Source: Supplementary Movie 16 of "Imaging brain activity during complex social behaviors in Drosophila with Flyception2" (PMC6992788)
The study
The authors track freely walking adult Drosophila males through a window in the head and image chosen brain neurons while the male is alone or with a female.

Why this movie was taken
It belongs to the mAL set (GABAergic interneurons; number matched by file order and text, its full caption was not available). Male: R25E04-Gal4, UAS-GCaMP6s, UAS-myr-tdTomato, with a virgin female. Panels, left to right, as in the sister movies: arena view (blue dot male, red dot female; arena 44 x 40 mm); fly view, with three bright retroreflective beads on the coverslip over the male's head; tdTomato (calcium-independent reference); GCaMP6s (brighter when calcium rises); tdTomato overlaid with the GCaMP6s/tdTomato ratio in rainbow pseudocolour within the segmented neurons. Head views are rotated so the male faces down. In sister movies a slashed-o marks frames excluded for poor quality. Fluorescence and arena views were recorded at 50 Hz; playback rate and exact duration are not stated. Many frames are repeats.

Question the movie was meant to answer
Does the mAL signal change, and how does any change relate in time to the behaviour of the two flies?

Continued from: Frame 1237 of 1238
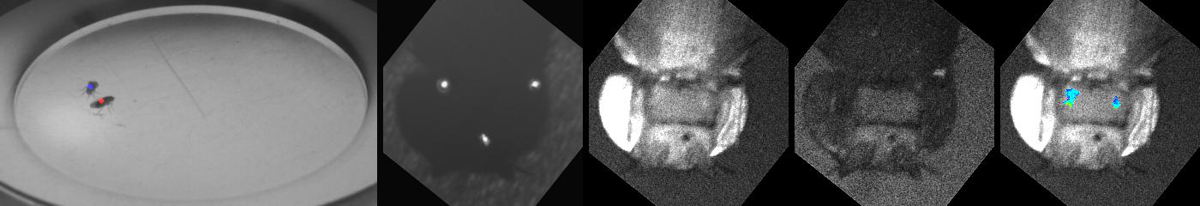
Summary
MAL neurons are GABAergic interneurons. In other work, they carry pheromone input from a male's foreleg taste neurons and inhibit courtship-promoting P1 neurons [PMC4695383]. Here, the GCaMP6s/tdTomato ratio tracked their calcium in a male with a virgin female. Because many frames repeat, I give times as frame numbers.

The female did most of the approaching and leaving, while the male stood or turned so that his head kept pointing roughly toward her. She moved off by 157 and returned by 313, when he turned about 45 degrees as she passed round him. She met his head near 430 to 450, stepped about 2 mm away with her rear toward him between 589 and 745, and came back by 823. From about 898 to 964 he spread both wings beside her, and from about 940 to 964 his head was under what is almost certainly her wing. The wings closed at 967. She left by about 1099 unpursued, and was back at his head before 1234. Readable ratios stayed mostly low to low-intermediate, apart from brief high values that were usually on one side.

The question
The movie answers the question only partly. It shows no convincing mAL change tied to the female's approach, her closeness, the male's turns or his wing spreading. Across readable frames the ratio did not vary with the distance between the flies, and the two sides did not rise and fall together. High values came on one side early (to about 79, highest after she had moved off), near 265, and then on the other side at 277–334, unmatched by a GCaMP6s flash, so they are probably noise. The best evidence is the long sharp baseline with a gap between the flies (589–745), her approach (745–823, before the blur), his turn (826–862) and her final approach (1129–1234). Wing spreading was read only in patches (901–934), and its widest part and the closest overlap (937–964) and nearly all of 973–1090 were excluded. No tap was identified, so a confirmed contact response is not tested.

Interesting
1. The male probably courted while mAL stayed low in the readable frames: he kept facing the female and spread both wings (about 898–964). I am confident of the wing spreading, less so that it is courtship, since song usually uses one wing and threat or a mounting attempt could look similar. Sound recording and side-view video would tell these apart.

2. His head passed beneath the female's wing (about 940–964), so touch was likely, yet mAL showed no strong signal at 967. Either no effective pheromone contact occurred, or the response was small or brief. I am fairly sure of the overlap, unsure of the rest. Side-view video of his forelegs, with and without the foreleg tips, would test this.

3. He let the female walk away soon after the display (about 1099), with low mAL calcium. His courtship drive may have fallen without a rise in mAL, although steady inhibition would also fit, and the window or mount could hinder him. I am confident about the lack of pursuit, not its cause. Imaging P1, silencing mAL and testing unmounted males would help.

4. His turns followed the female's position (253–313, 541–571), without a clear mAL change. Vision or touch might guide this orientation independently of mAL. My confidence is moderate for the tracking, low for the cause. Repeating encounters in darkness, and silencing visual projection neurons or mAL, would test it.

